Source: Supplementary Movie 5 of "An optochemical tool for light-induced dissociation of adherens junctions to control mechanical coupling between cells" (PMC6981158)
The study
The authors present LInDA, a chemical and light-based tool for controlling adherens junctions, the cadherin-catenin contacts between epithelial cells. Human A431 epidermoid carcinoma cells lacking α-catenin carry two engineered proteins: a tailless E-cadherin with a Halo tag and a truncated α-catenin with a SNAP tag. The small molecule Ha-pl-BG is designed to join the two tags and can be cut by near-UV or 405 nm light.

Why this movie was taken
It belongs to the tests of collective behaviour in cell sheets. Cells were grown to confluence inside a silicone insert on a glass-bottom dish and given Ha-pl-BG; the insert was then removed, leaving free glass beside the sheet. No light cutting is described for this movie. Supplementary Movie 6 is the control without dimerizer. Single panel, phase contrast (grey levels, no fluorescent marker), 10x objective. The methods give one image every 5 min, starting 1 h after insert removal; the printed clock runs from 00:00 to 08:00 h. Scale bar 200 µm.

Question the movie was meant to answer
How do the cells in a dimerizer-treated sheet, and the edge of the sheet, behave over time once the confinement is gone?

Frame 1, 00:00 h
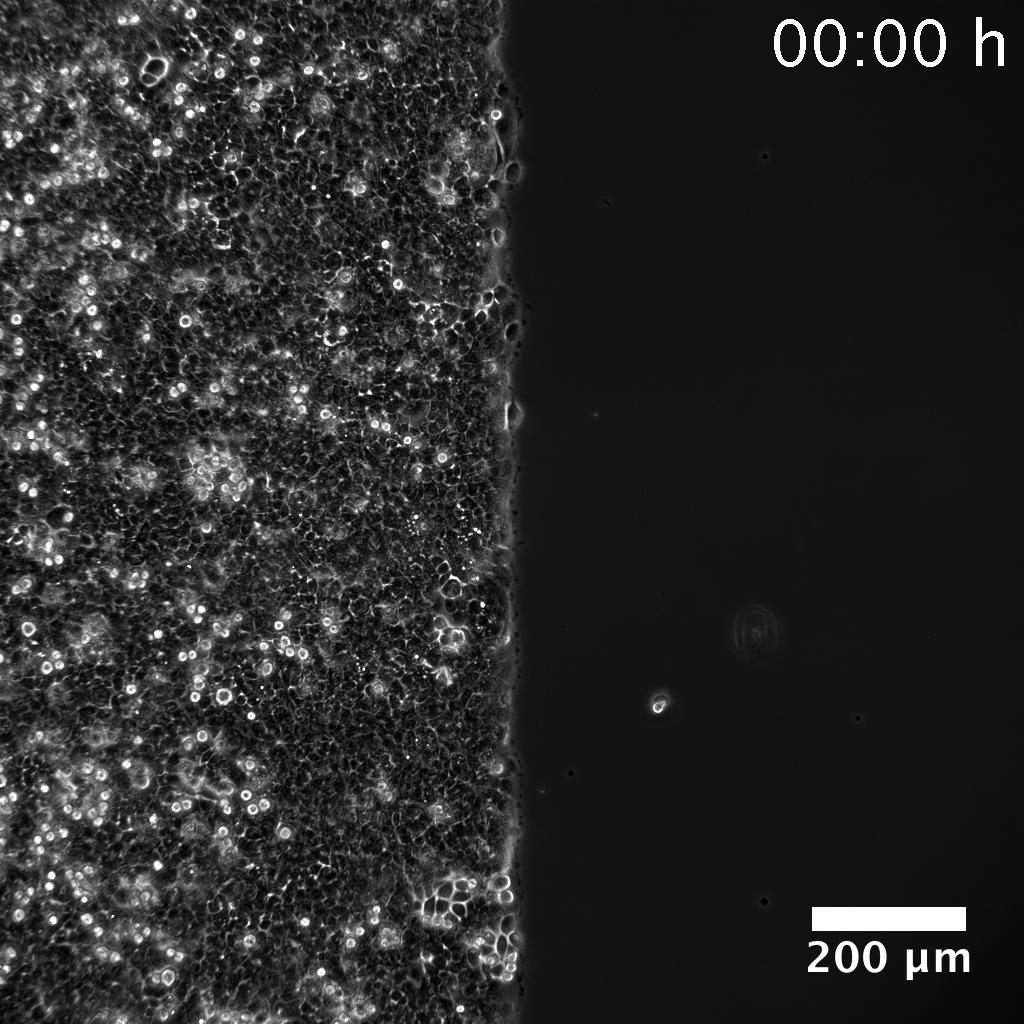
These A431 epidermoid carcinoma cells form a sheet whose cadherin contacts have been rebuilt with a drug. Normally E-cadherin's tail binds β-catenin, which recruits α-catenin, and α-catenin grips actin, so that neighbours resist and transmit each other's pull. These cells lack α-catenin, and their engineered cadherin has no tail; Ha-pl-BG is meant to bridge its Halo tag to the SNAP-tagged α-catenin and restore the actin link. Free glass now tests whether that link makes the cells advance as a connected sheet or lets them scatter individually. Phase contrast shows cell behaviour, not the linkage itself.

At clock zero, about an hour after insert removal, the sheet is crowded and still keeps the insert's straight border. Small, closely packed cells fill the interior with no obvious large gaps. Many phase-bright round cells lie on or among them, especially away from the border; they could be dividing, dying or loosely attached, which one frame cannot separate. Along the border, a narrow, smoother band probably marks front cells flattening or starting to extend lamellae onto the glass. No multicellular fingers project yet. Apart from one isolated body, a bright round part joined to a duller one and so probably two loose cells, the glass is essentially uncolonised.

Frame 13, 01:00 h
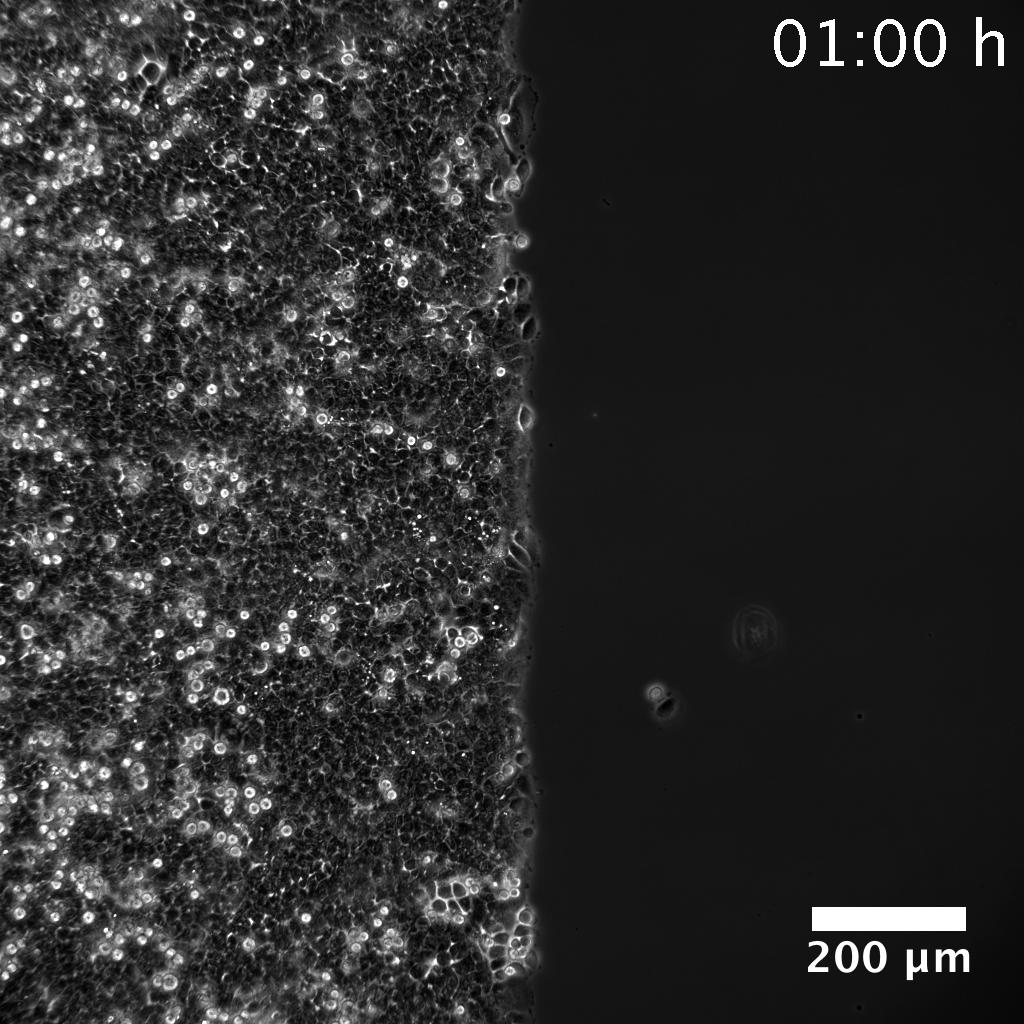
The sheet has begun moving onto the glass as one continuous front, advancing roughly 17–18 µm in the hour, with no cell seen breaking away. Front cells flatten into a thin margin, which supports the earlier reading of the smooth band as early lamellae. A few spread broadly, and some elongate toward the free space; Rac- and Arp2/3-driven actin assembly probably pushes these lamellae forward.

Behind them, cells about 100 µm back shift outward by about 8 µm and those 200 µm back by about 4 µm, while the sheet deeper than 300 µm hardly moves. Motion therefore seems to spread backward from the edge, as expected if rebuilt junctions let front cells pull on followers, although relief of crowding could contribute. The border is slightly more uneven, but has no multicellular fingers.

The isolated pair on the glass attaches: within about half an hour one of its two cells spreads into a broad, dark, flat body while the other stays round. Both parts were already there at clock zero, so the pair did not arise by division in this hour.

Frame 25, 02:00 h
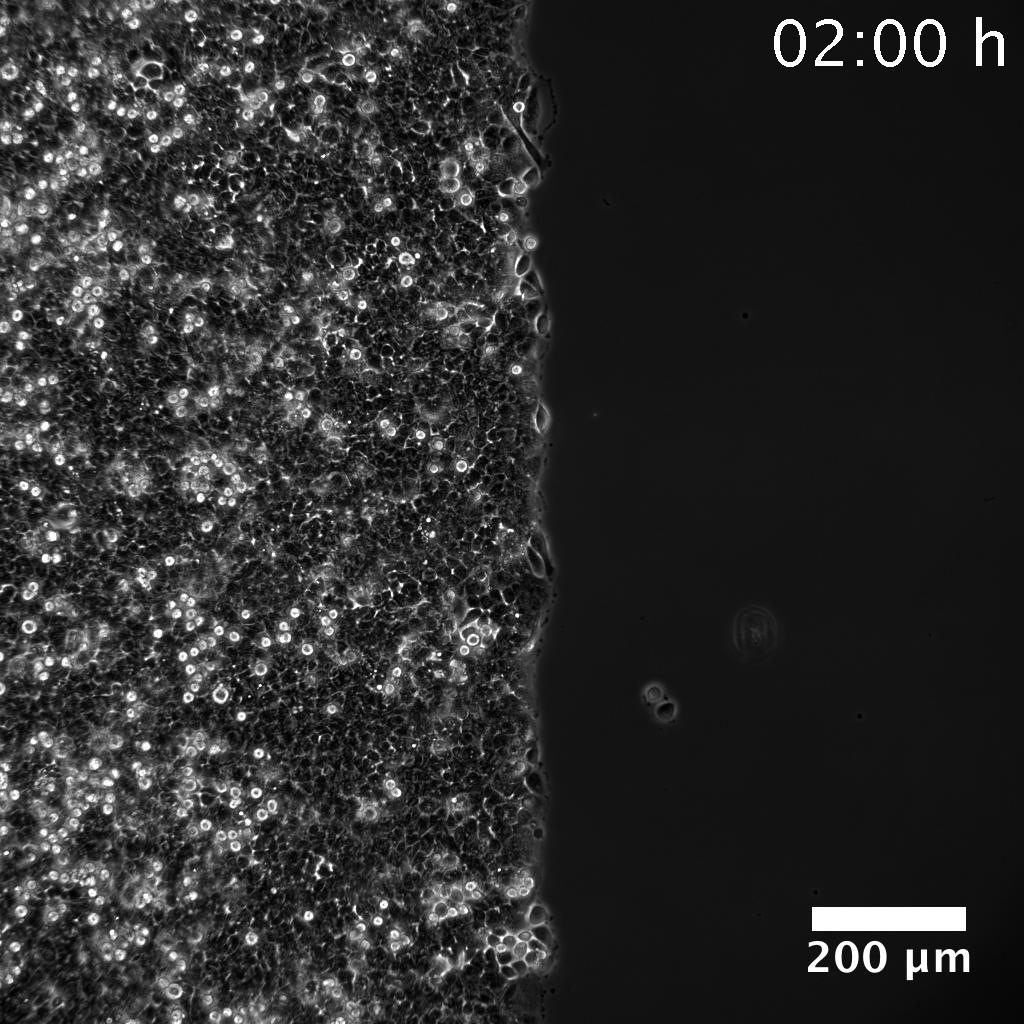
The sheet keeps advancing as one unbroken front at much the same pace, about 18 µm over this hour, and no front cell detaches. What has changed is how far the motion reaches. A rounded cell about 50 µm behind the margin now keeps pace with the front, cells around 100 µm back move outward by roughly 10–15 µm, and those about 250 µm back by only a few. Deep cells barely shift.

This graded recruitment suits rebuilt cadherin–actin links passing front-cell traction to followers. Crowded cells expanding into new space could give a similar gradient, so the Movie 6 control is needed to judge the linkage.

Front cells remain flattened. One has stretched into a long spindle slanting along the border, yet stays within the sheet; neighbours on both sides probably hold it. Still no fingers form. The isolated body now looks like two adjoining, attached cells that hardly travel.

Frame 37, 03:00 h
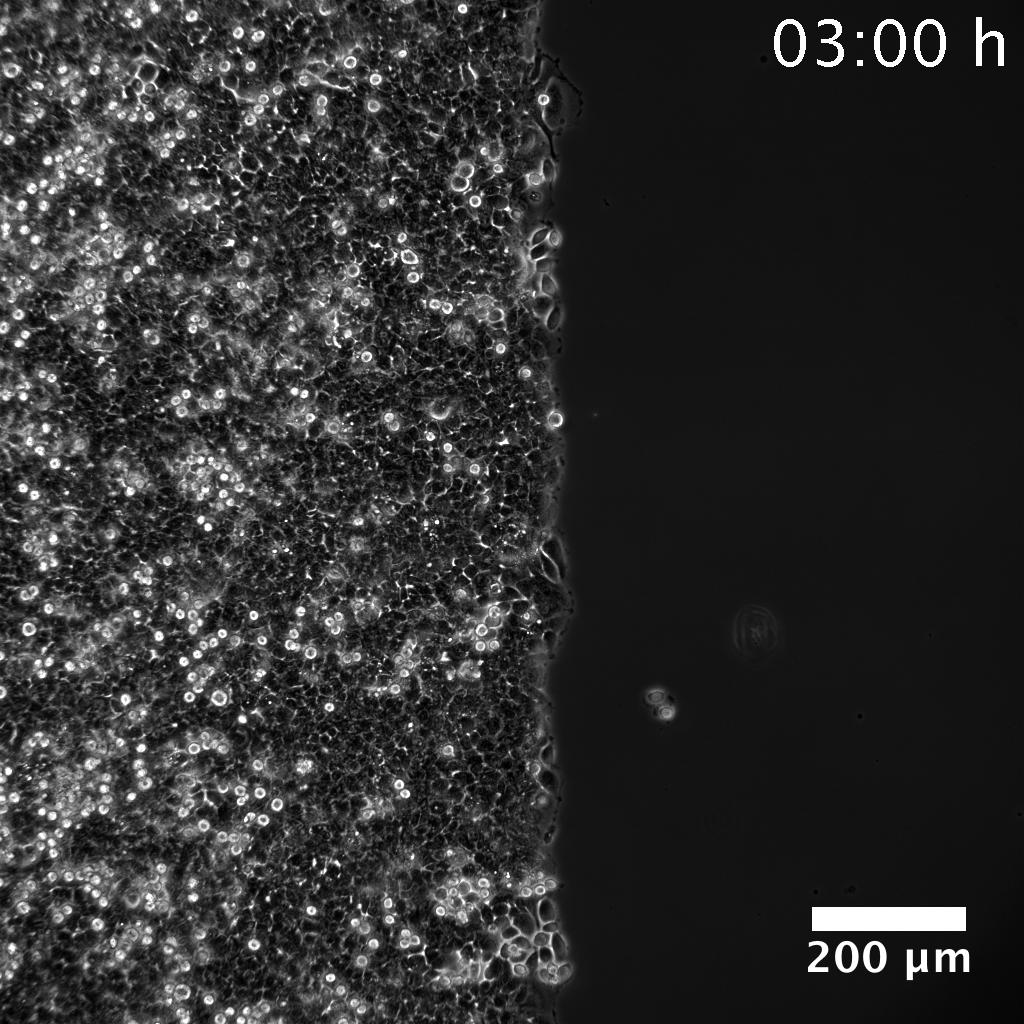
The sheet keeps colonising the glass as one connected front, gaining about another 20 µm on average with no cell seen leaving. The pace is no longer quite uniform: near one end, a broadly spread cell's thin lamella gains nearer 35 µm, and a rounded cell just behind it keeps up. This shallow bulge is not a multicellular finger.

Followers about 100 µm back again move outward by 10–15 µm, and some 200–350 µm back now shift by 5–10 µm, while others at similar depth stay put. Recruitment therefore reaches deeper but patchily, perhaps because crowding or rebuilt coupling varies locally.

The slanting spindle cell moves outward with its neighbours. Midway along the border, an elongated cell rounds up and turns phase-bright by about 02:30, yet stays at the margin; it may be entering mitosis, but no division is seen and partial detachment is possible. The isolated pair stays together, one cell rounding brightly, and barely travels.

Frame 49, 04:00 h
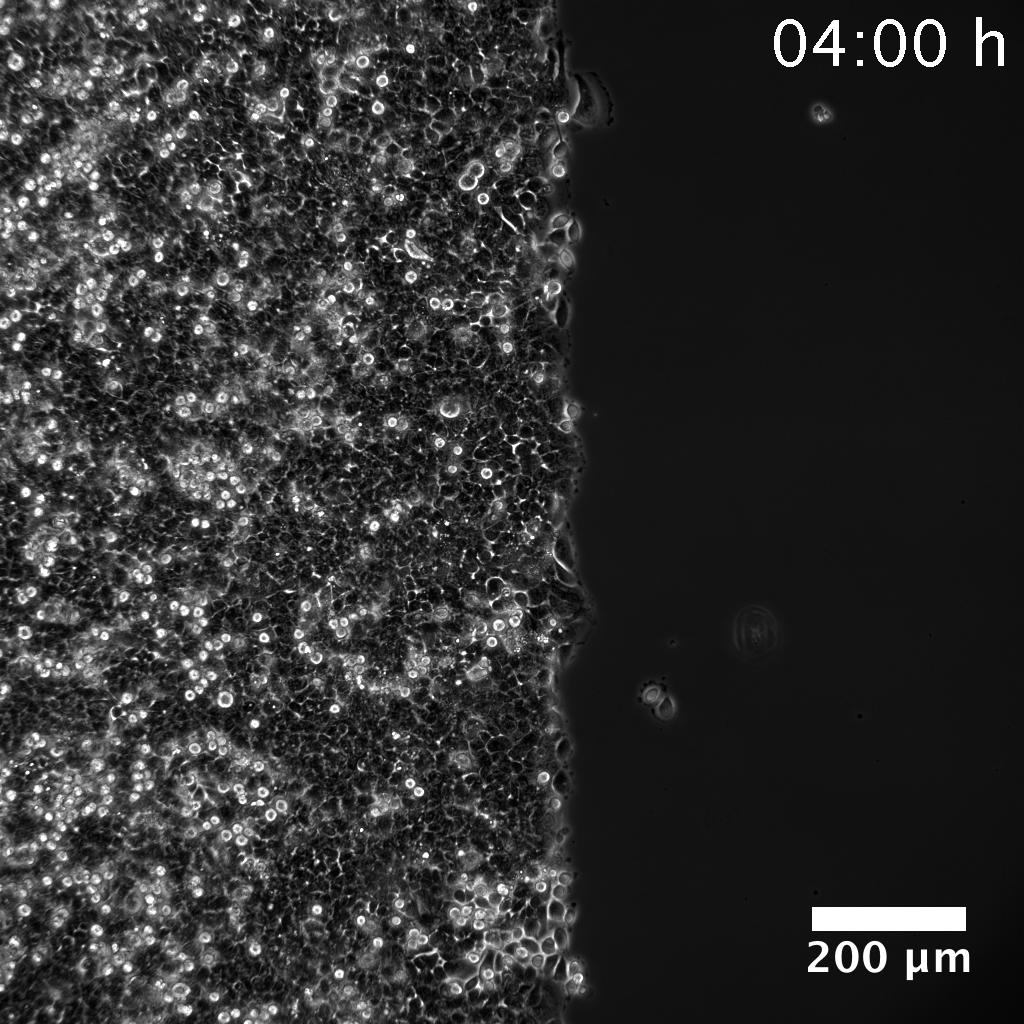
The rounded front cell midway along the border divides. It is still one sphere at 03:00, two adjoining spheres by 03:05, and by about 03:35 the daughters are dimming and re-spreading at the margin. About 45 minutes of rounding before the split is typical of mitosis and rules out detachment; the sheet keeps both daughters in its front line.

The front meanwhile gains a little under 20 µm on average and stays connected. At the bulge the broad lamella gains about 40 µm, while the rounded cell behind it moves only about 25 µm. Protrusion there is probably outrunning body transport, so one cell is spreading while its neighbours hold the line, and no multicellular finger forms. The slanting spindle beside it thins to a thread.

Recruitment stays patchy but reaches deeper. A pair about 200 µm back moves outward by about 15 µm and a cell more than 400 µm back by nearly 10 µm, while another pair about 150 µm back stays put. Relayed pull through rebuilt junctions or relief of crowding could both explain this.

The isolated pair flattens again without travelling. A new cell on distant glass appears too suddenly to have crawled from the sheet, so it probably drifted in.

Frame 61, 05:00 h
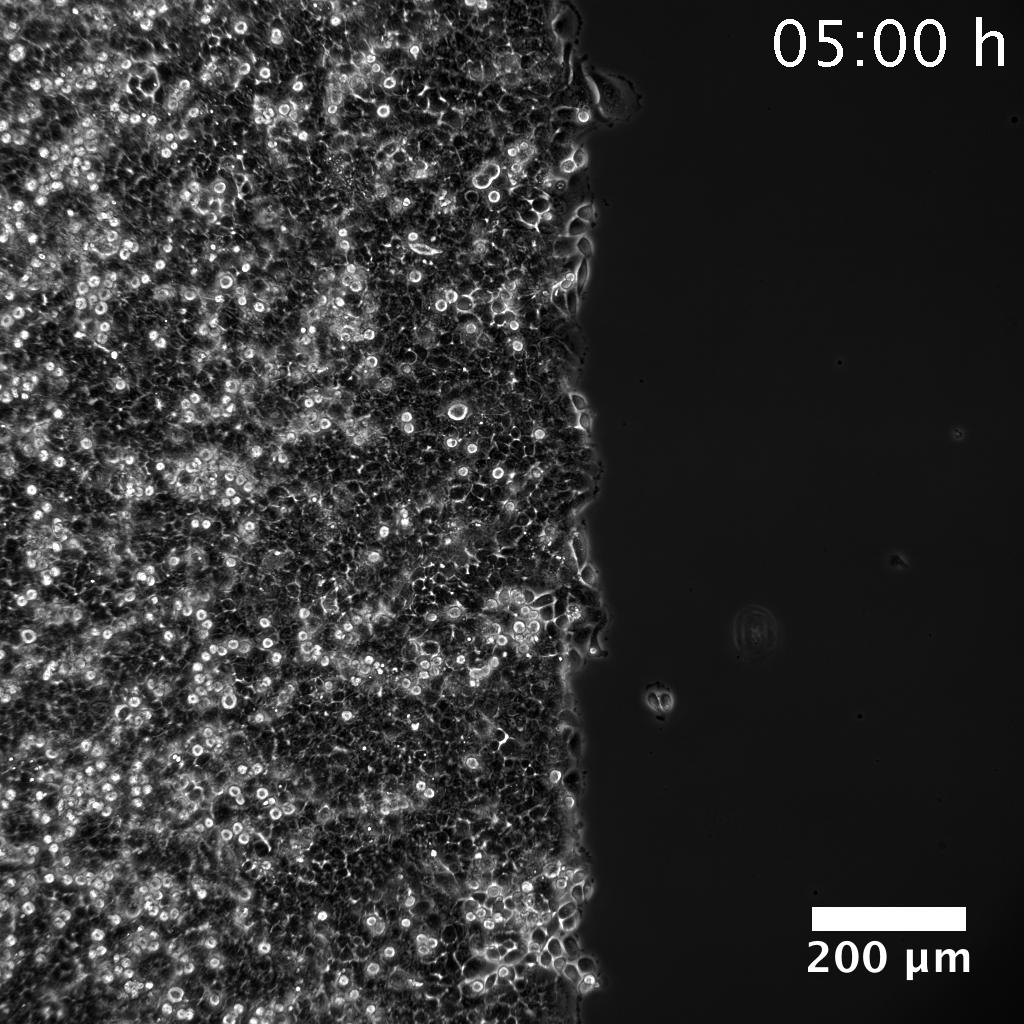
The sheet still advances as one cohesive front and slightly faster, gaining roughly 21–23 µm on average, with no front cell seen leaving. At the bulge, the leading cell's lamella gains about 35 µm and the rounded cell behind it about 25 µm, so body transport still lags a little. That cell stays joined to the sheet and draws no file of followers into a finger.

Followers are now more evenly recruited: several cells 120–200 µm back move outward by 10–17 µm, while some about 450 µm back shift only about 5 µm. Rebuilt junctions passing traction rearward would fit, but so would crowding relief.

About 100 µm behind a slightly protruding stretch, rounded cells gather into a tighter cluster beside stretched cells. Local contraction or piling-up could cause this.

The isolated pair reorients and compacts without separating; stronger adhesion or simple rounding could explain that. The distant cell moved over 100 µm within ten minutes, far too fast for crawling, so it was drifting. It reached the sheet's margin at 04:20 and was gone five minutes later, so it did not settle there.

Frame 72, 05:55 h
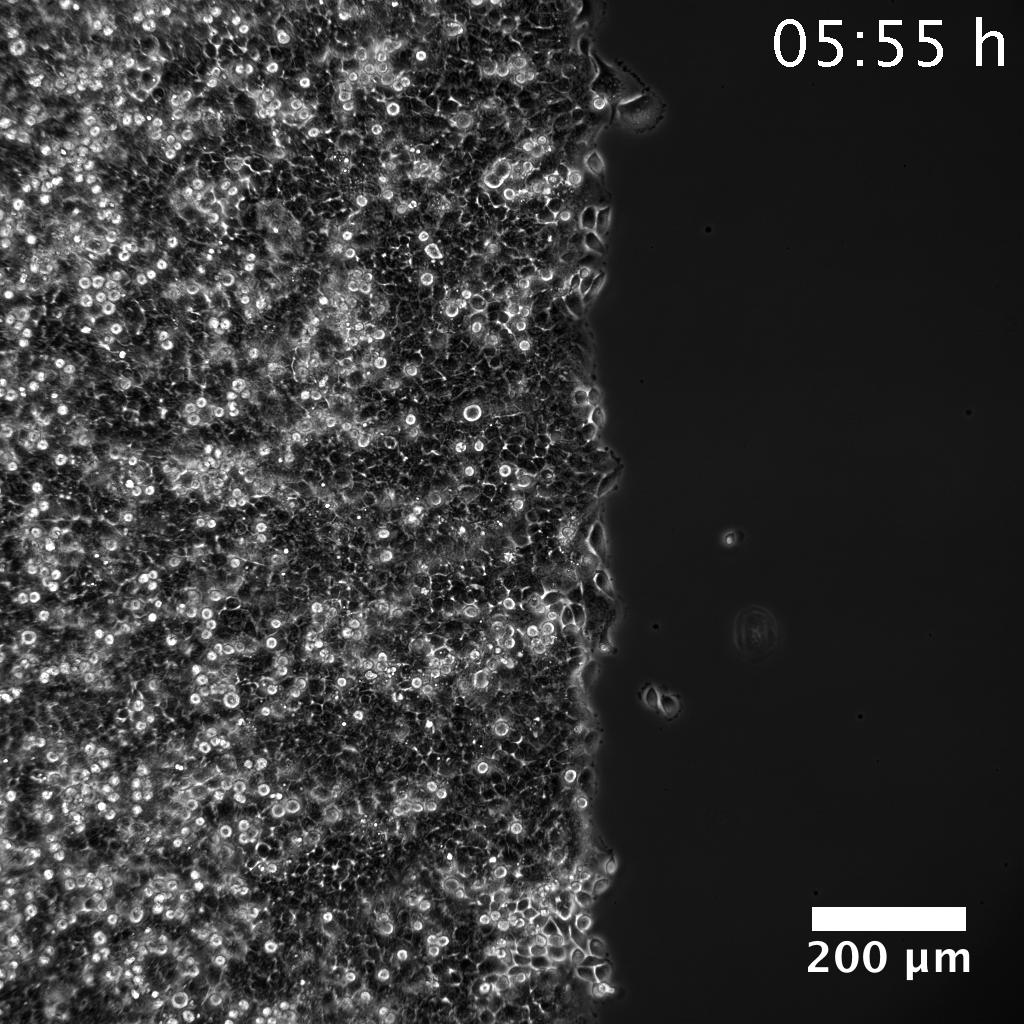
The sheet moves onto the glass as one joined front, gaining about 21–22 µm in 55 minutes, so its pace is creeping up rather than fading. At the bulge, the leading cell's lamella gains about 33 µm and the rounded cell behind it about 20 µm. The leader is no longer quite alone: a neighbour spreads out behind its flank with a ruffled margin of its own, and the bright seam between them swings round as both move. Contact with this follower, rather than a thinning tail, now joins the leader to the sheet. Two cells are still not a multicellular finger.

The deeper sheet joins in more strongly: cells about 200 µm back typically move outward by about 16 µm, nearly matching the front, those 300 µm back by about 12 µm, and those near 500 µm by about 7 µm. Coupling or crowding relief still fits both.

The tight cluster noted last time persists and rides outward with its neighbours. That favours a lasting pile-up of rounded cells over a brief contraction.

The isolated pair re-spreads and reorients without separating or travelling. Another body on the glass jumps over 100 µm between pauses, so it is drifting rather than crawling.

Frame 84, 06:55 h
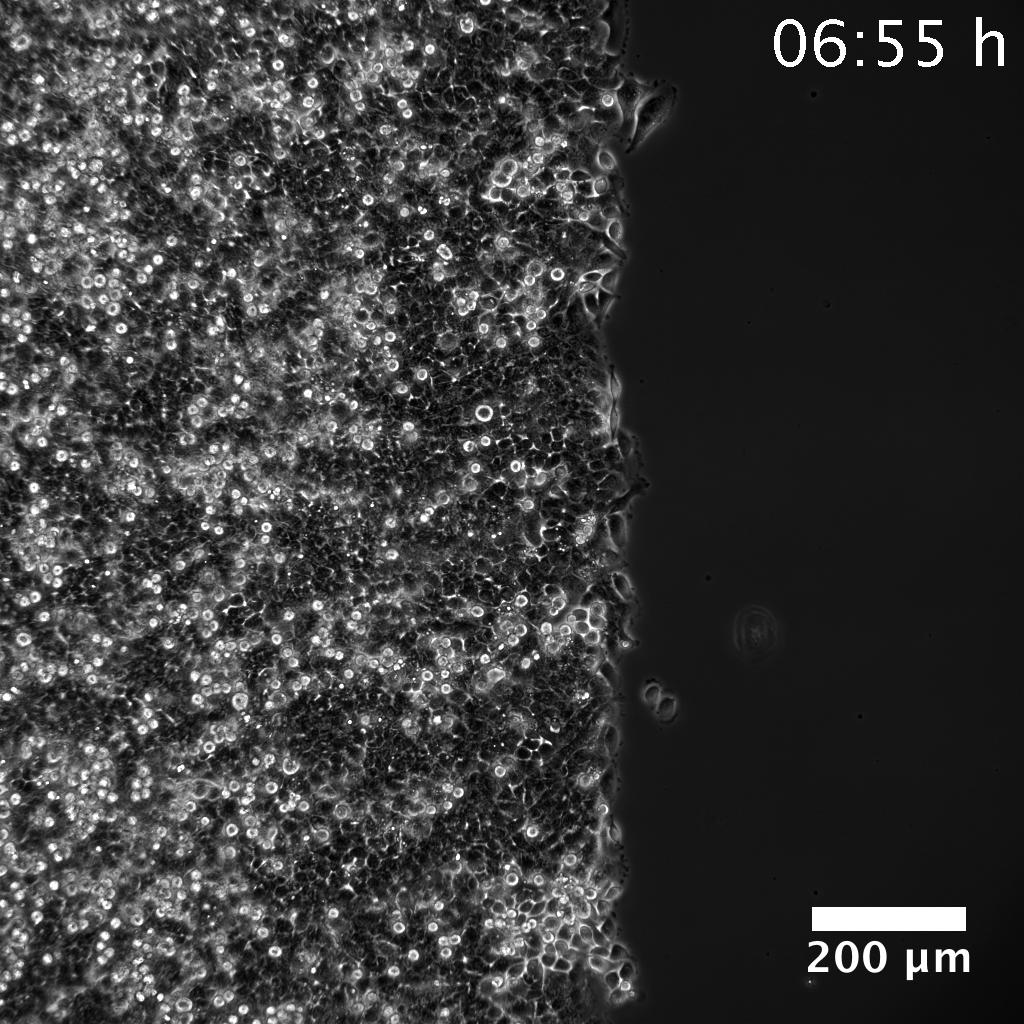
The sheet keeps advancing as one joined front, gaining about 25 µm, but its leading spot is changing. At the bulge, the leader's tip gains only about 15 µm and the rounded cell behind it about 12 µm, so the rest of the margin begins to catch up. The neighbour that followed the leader out now spreads broadly behind it, and the leader narrows from a fan into an oblique spindle with a process pointing along the border. It has probably lost outward polarity; the new contact behind it or resistance from the sheet could be responsible, and the movie does not separate them. Midway along the border, another front cell extends about 35 µm instead. Leadership thus looks local and temporary, with neither site forming a multicellular finger.

Followers about 170–200 µm back move outward by roughly 14–16 µm and those 400–500 µm back by about 6–7 µm, while the deepest cells hardly move. The depth of outward motion has levelled off, although the front has not slowed. Rebuilt coupling or crowding relief could explain the gradient.

The isolated pair rounds and re-spreads without separating or travelling, as the sheet closes in on it.

